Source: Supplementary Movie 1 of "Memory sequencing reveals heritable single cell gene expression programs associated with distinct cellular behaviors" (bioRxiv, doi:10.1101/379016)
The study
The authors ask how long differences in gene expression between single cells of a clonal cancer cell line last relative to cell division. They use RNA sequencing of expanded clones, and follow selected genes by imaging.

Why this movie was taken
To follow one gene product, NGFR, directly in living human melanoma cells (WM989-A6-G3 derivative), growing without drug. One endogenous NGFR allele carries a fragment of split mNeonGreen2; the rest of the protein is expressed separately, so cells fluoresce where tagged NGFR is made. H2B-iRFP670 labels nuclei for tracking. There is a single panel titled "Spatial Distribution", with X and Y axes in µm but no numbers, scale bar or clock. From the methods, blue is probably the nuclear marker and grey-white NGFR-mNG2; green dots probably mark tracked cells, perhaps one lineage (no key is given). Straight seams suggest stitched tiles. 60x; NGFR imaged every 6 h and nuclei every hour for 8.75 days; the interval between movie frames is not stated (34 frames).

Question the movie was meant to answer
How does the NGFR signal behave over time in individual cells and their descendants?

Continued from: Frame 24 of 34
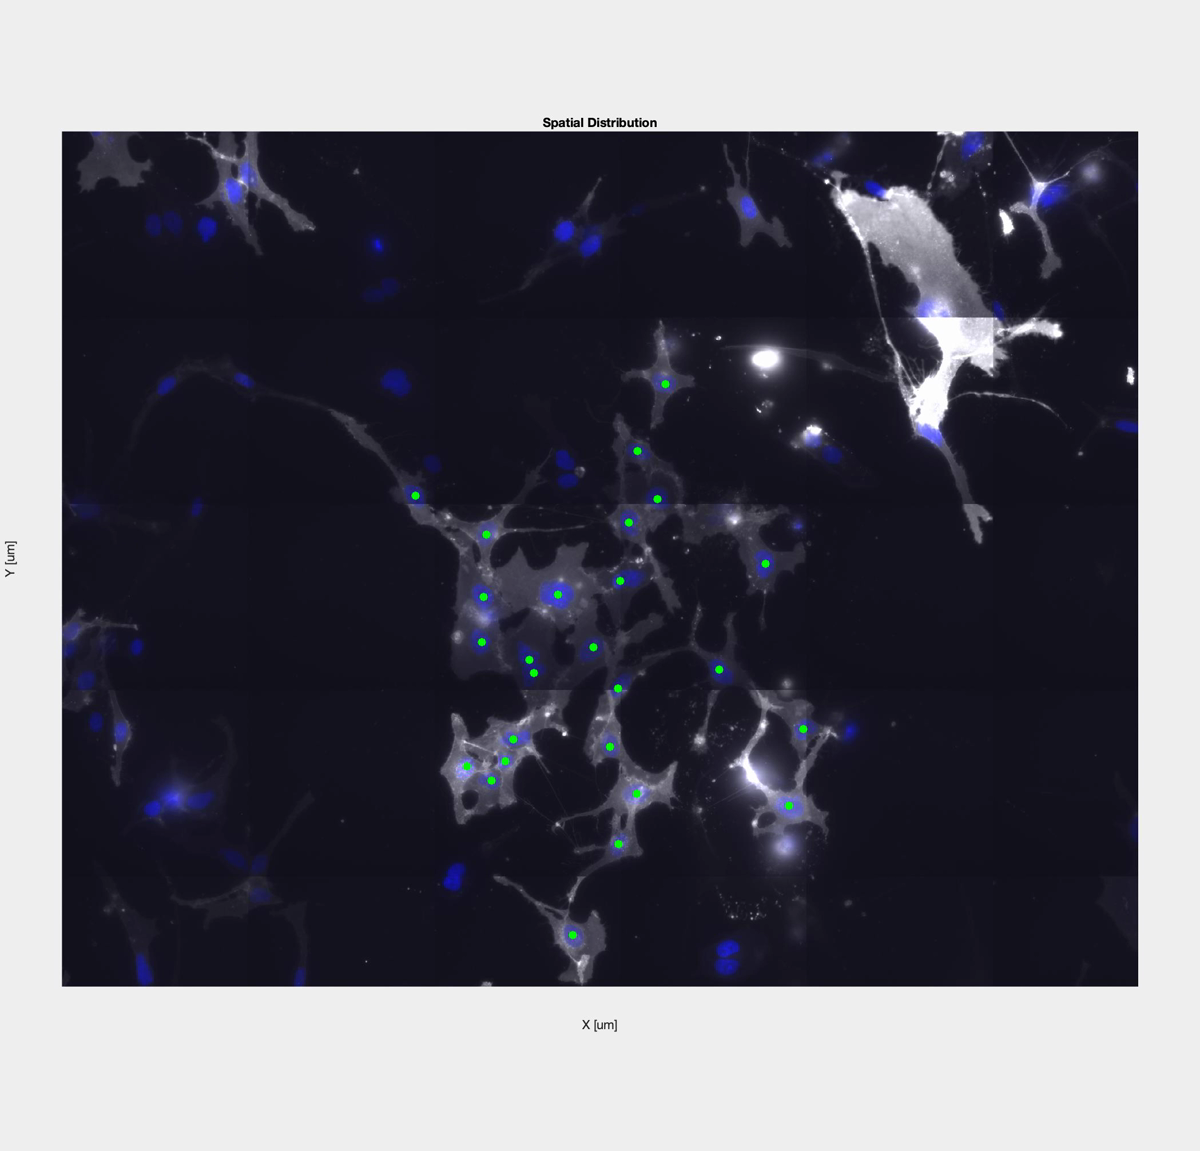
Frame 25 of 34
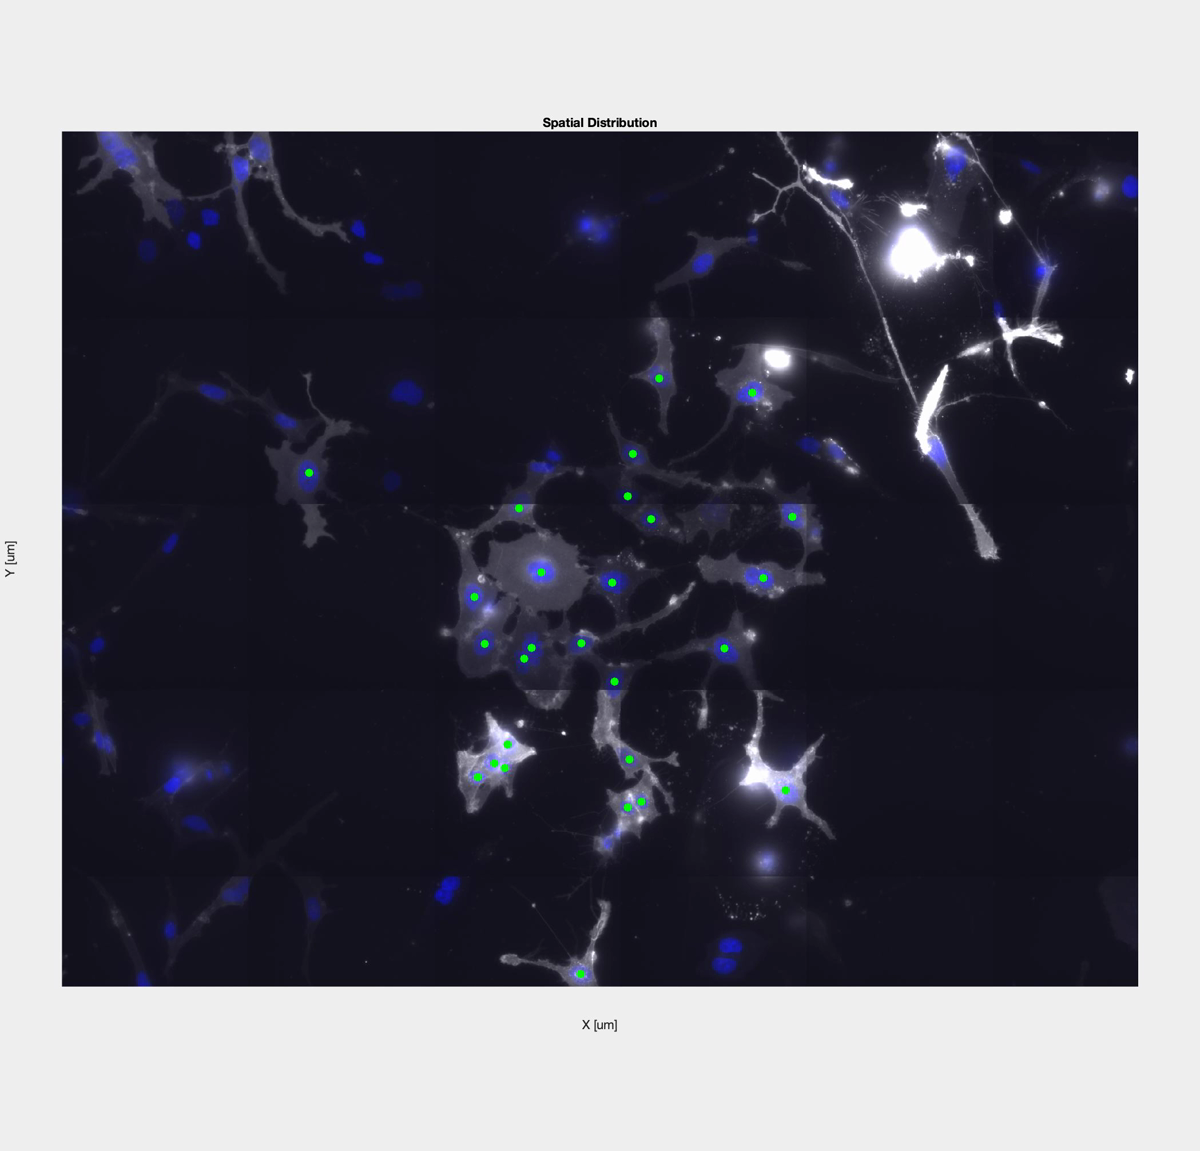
The large NGFR-high cell in the upper right has abruptly pulled in its lamella and become a saturated round body, leaving thin processes and fine NGFR-positive particles. Rounding concentrates an existing receptor pool, so this brightness need not mean new synthesis. Glare hides its nuclei, leaving death, mitotic rounding and violent retraction all possible. The strap I attributed to it was probably partly a neighbour, because a separate elongated, positive cell with its own nucleus remains there, next to a very bright sliver that may be left-behind membrane.

The smaller NGFR-high sister remains a blurred body off its particle-marked footprint, making death more likely.

The tracked lineage, now twenty-seven marked cells, keeps dispersing. One cell crawled well out to the left, and another, probably from the upper group, now touches the old collapsed body while its own lamella stays dim. Upper descendants remain modest; the compact lower-left four look brighter, partly through contraction, since lower cells covered less area without gaining total receptor in this step. One lower-right marker vanished and a lower-centre nucleus is unmarked, so tracking gaps limit the division count.

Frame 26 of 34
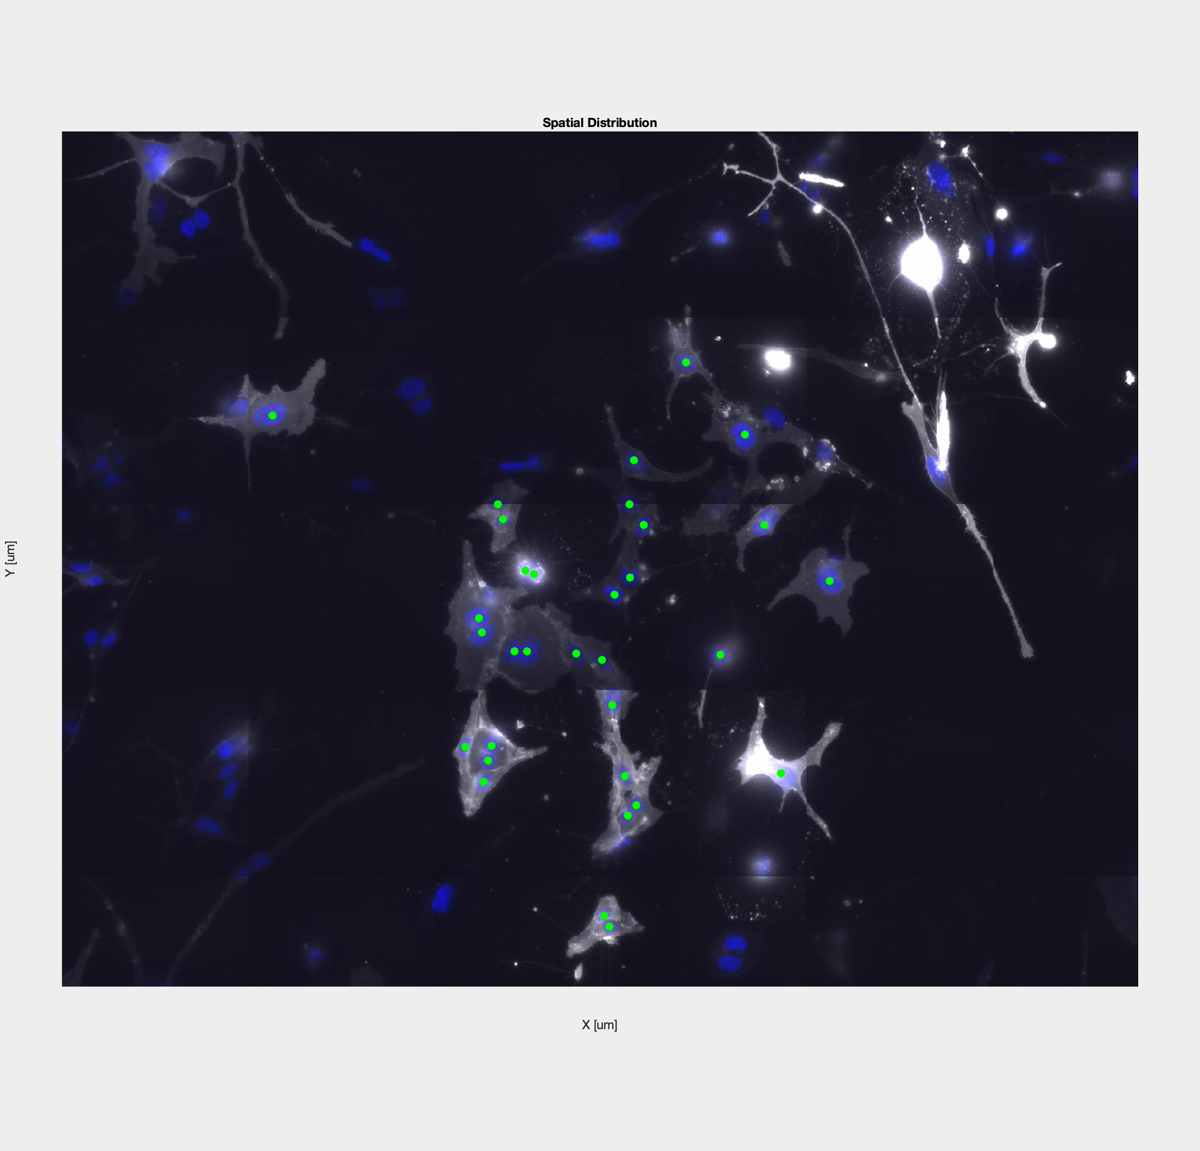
The tracked lineage is dividing again, going from twenty-seven to thirty-two marked cells. The left group's broad, flat cell has rounded into a bright body with two markers, so it is probably finishing mitosis and its brightness reflects concentrated membrane. Close pairs at the upper-left edge, centre and bottom fit recent divisions without strong NGFR induction. A spread lower-right cell has become a hazy ball, perhaps the next to divide. Thirty-two matches five complete doublings, but tracking gaps could hide lost cells or a sixth round.

The marked cell touching the old collapsed body crawled away and stays dim, so contact did not raise its NGFR lastingly.

The collapsed upper-right cell remains saturated and smoother, drawn between two thin processes, with NGFR-positive particles scattered over its former footprint. Without daughters or respreading, death or sustained retraction now looks likelier than mitosis. The elongated neighbour has lengthened past the bright sliver and its own membrane is dimmer, supporting the sliver as left-behind material.

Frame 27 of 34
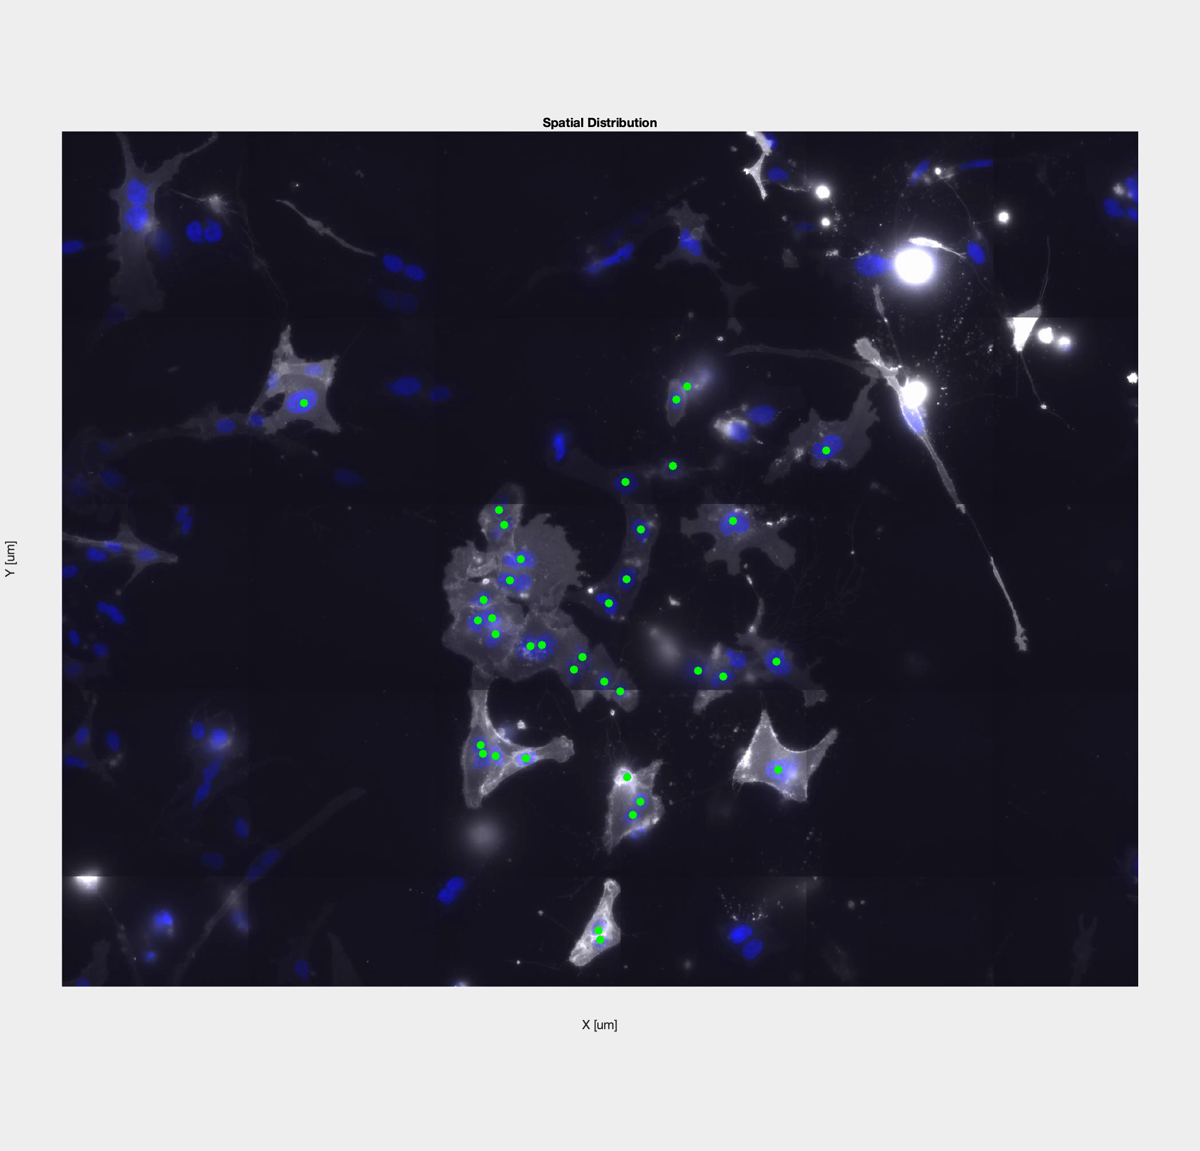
The tracked lineage is still dividing without strong NGFR induction, rising from thirty-two to thirty-seven markers. Passing thirty-two means some branches have probably entered a sixth round, though tracking gaps persist. The bright round left-group cell opened into two flat cells with broad, dim lamellae, confirming mitotic rounding. The hazy lower-right ball gave way to what is probably a spreading pair, and an upper cell became a close pair. Lower-branch cells still look brighter.

Several NGFR-rich bodies are now coming loose, which favours death over retraction. The old collapsed body is no longer at its site, and the smaller NGFR-high sister's blurred body has left its footprint. The tracked cell beside the vanished bright patch is now only moderately positive, so much of that glare was not its own. The upper-right body is a smooth, saturated sphere without its processes; the nucleus beside it may be a neighbour's.

The elongated neighbour has withdrawn its branched upper process. A bright ball replaces the sliver against it, either the sliver rounded up or a drifting body.

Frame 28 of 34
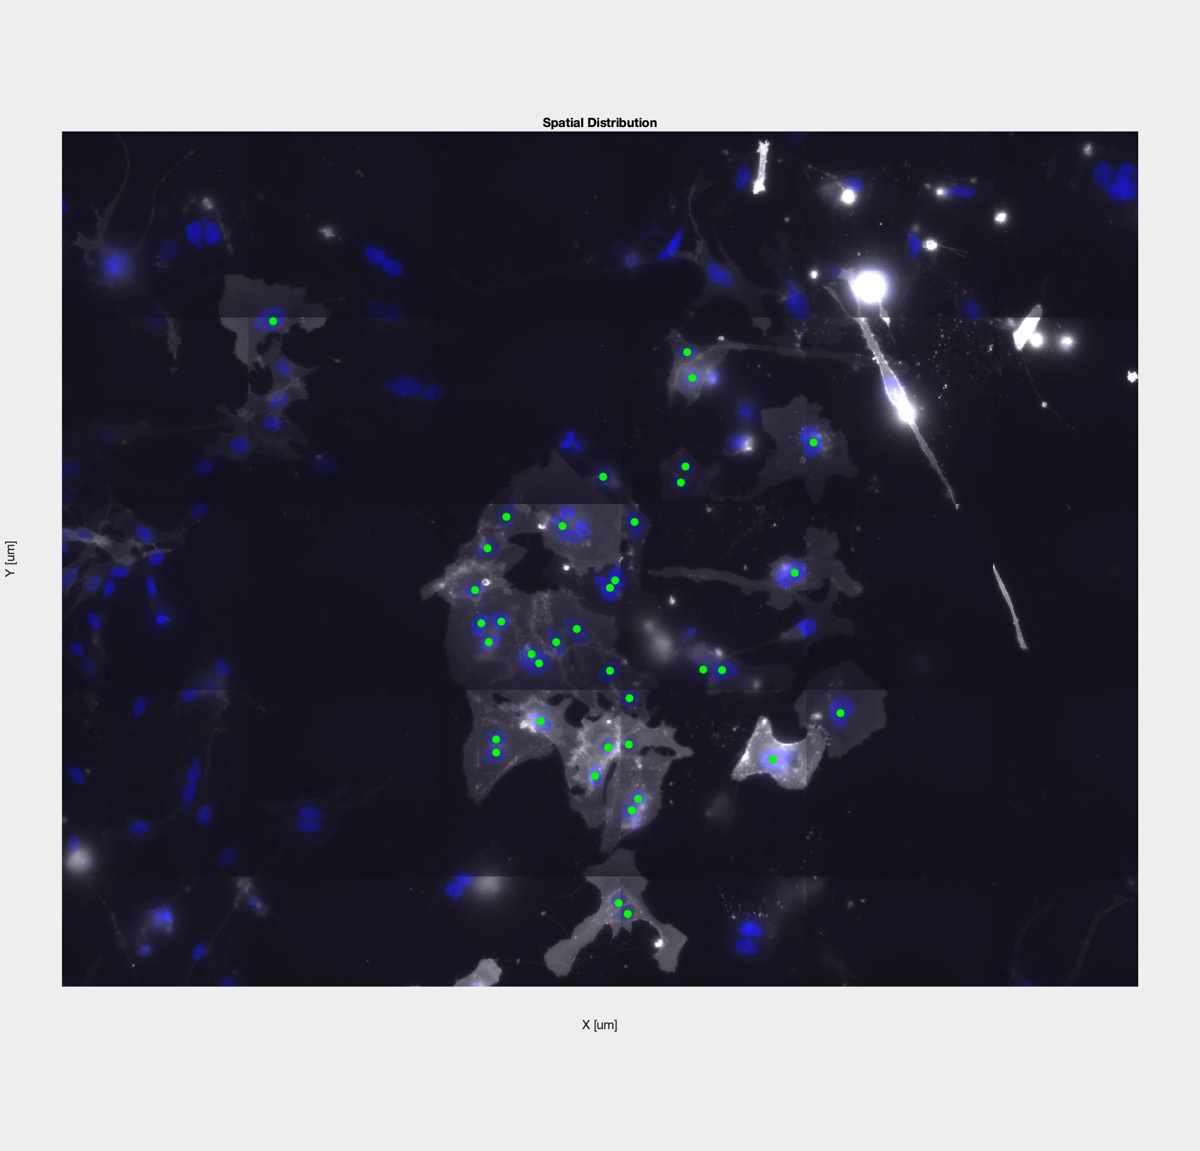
The tracked lineage is mostly spreading and moving this step, with little division: markers go from thirty-seven to thirty-eight. Several cells dim as they flatten, which fits a fixed receptor pool spread over more area; in the lower branch, signal per cell holds up as area grows. The bright bottom cell has opened into three broad, dimmer arms, and the outlying upper-left cell has become a flat, faint sheet. The compact lower-left four have spread to meet their lower neighbours and still look brighter than the upper cells.

At the lower right, a bright marked cell now touches a very flat, dim one. The bright cell's membrane is roughly three times brighter even after allowing for tile shading, so different NGFR levels are likely, with cell thickness contributing. Its former saturated patch is gone, so this may be a descendant with truly raised NGFR.

One marked left-group cell shows about three clustered nuclei, either overlapping cells or failed division.

The smooth upper-right body has shifted toward the elongated neighbour's upper end, further favouring a detached dead cell. The bright ball now lies along the neighbour's body, stuck, engulfed or part of it. The break in its lower process falls at tile seams, so severing is uncertain.

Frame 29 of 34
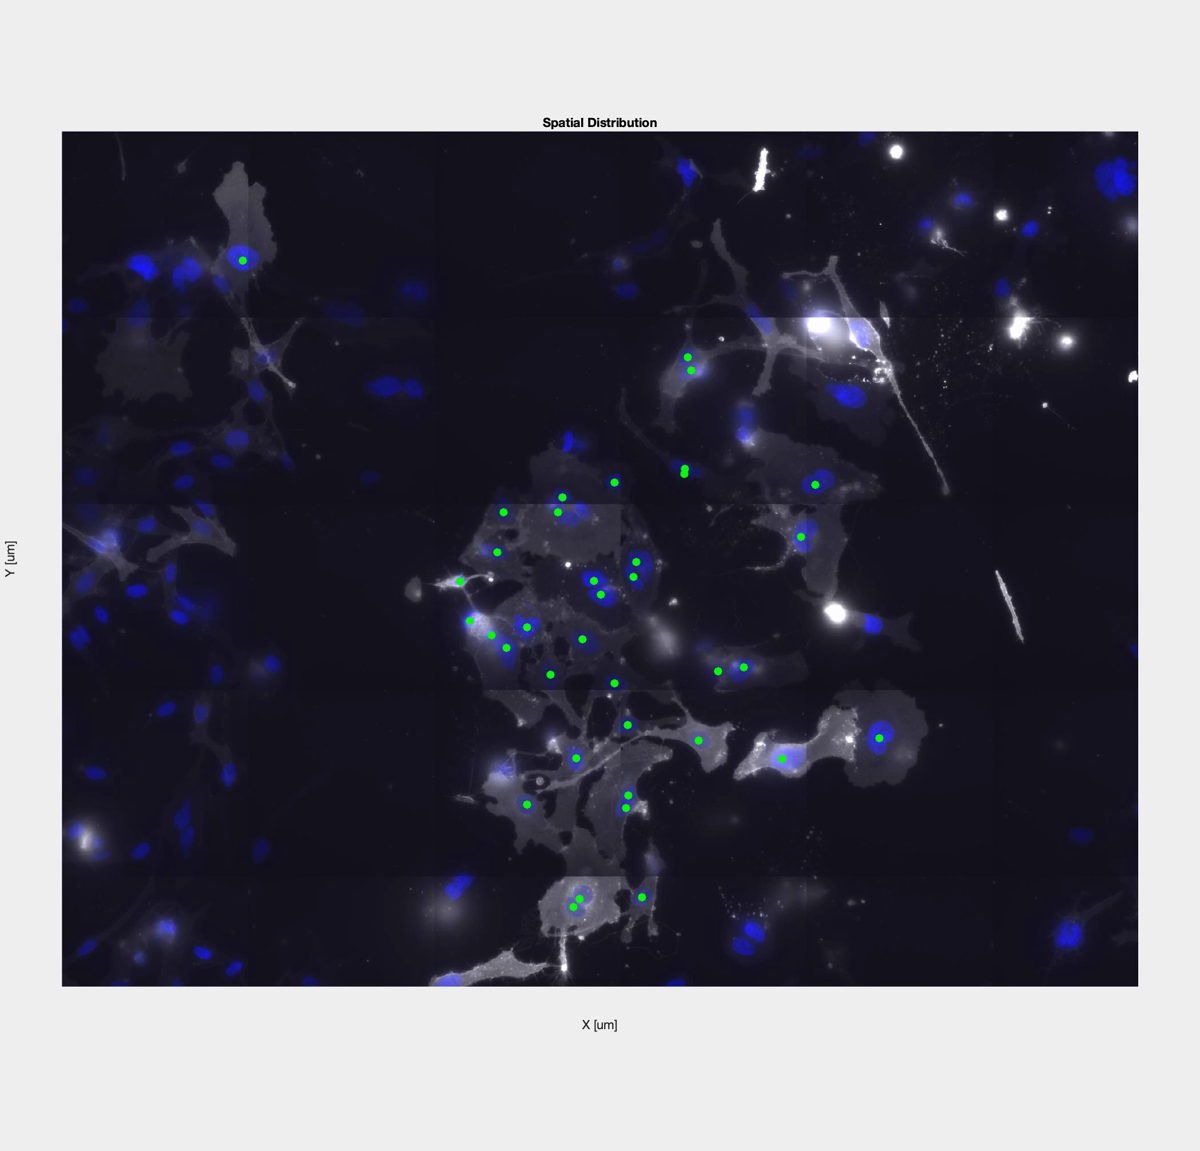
The tracked lineage is mainly reshaping this step and still shows no widespread strong NGFR induction, with thirty-seven markers against thirty-eight before; the missing one is probably a tracking gap. The lower descendants withdrew their lamellae into narrow, branched processes, and one crawled away trailing a long strand. The three-armed bottom cell contracted into a brighter, compact shape, most simply the same receptor pool on less spread membrane. A left-group cell also became bright and hazy, possibly rounding for mitosis. Its neighbour with clustered nuclei stays flat and dim, so failed division or overlap remain open.

The bright lower-right cell stretched toward its flat neighbour, and they still differ in NGFR despite contact.

The elongated unmarked cell shed its bright ball, leaving granules and a moderately positive membrane, so much of its brightness was adhering material. A second NGFR-positive unmarked cell, with its own nucleus and long processes, now lies to its left, where no such cell was evident one frame ago. It has probably crawled in. The first cell's lower process now ends short of the tile seam while a detached sliver persists beyond, supporting real severing. The saturated sphere shifted again, consistent with a loose dead cell.

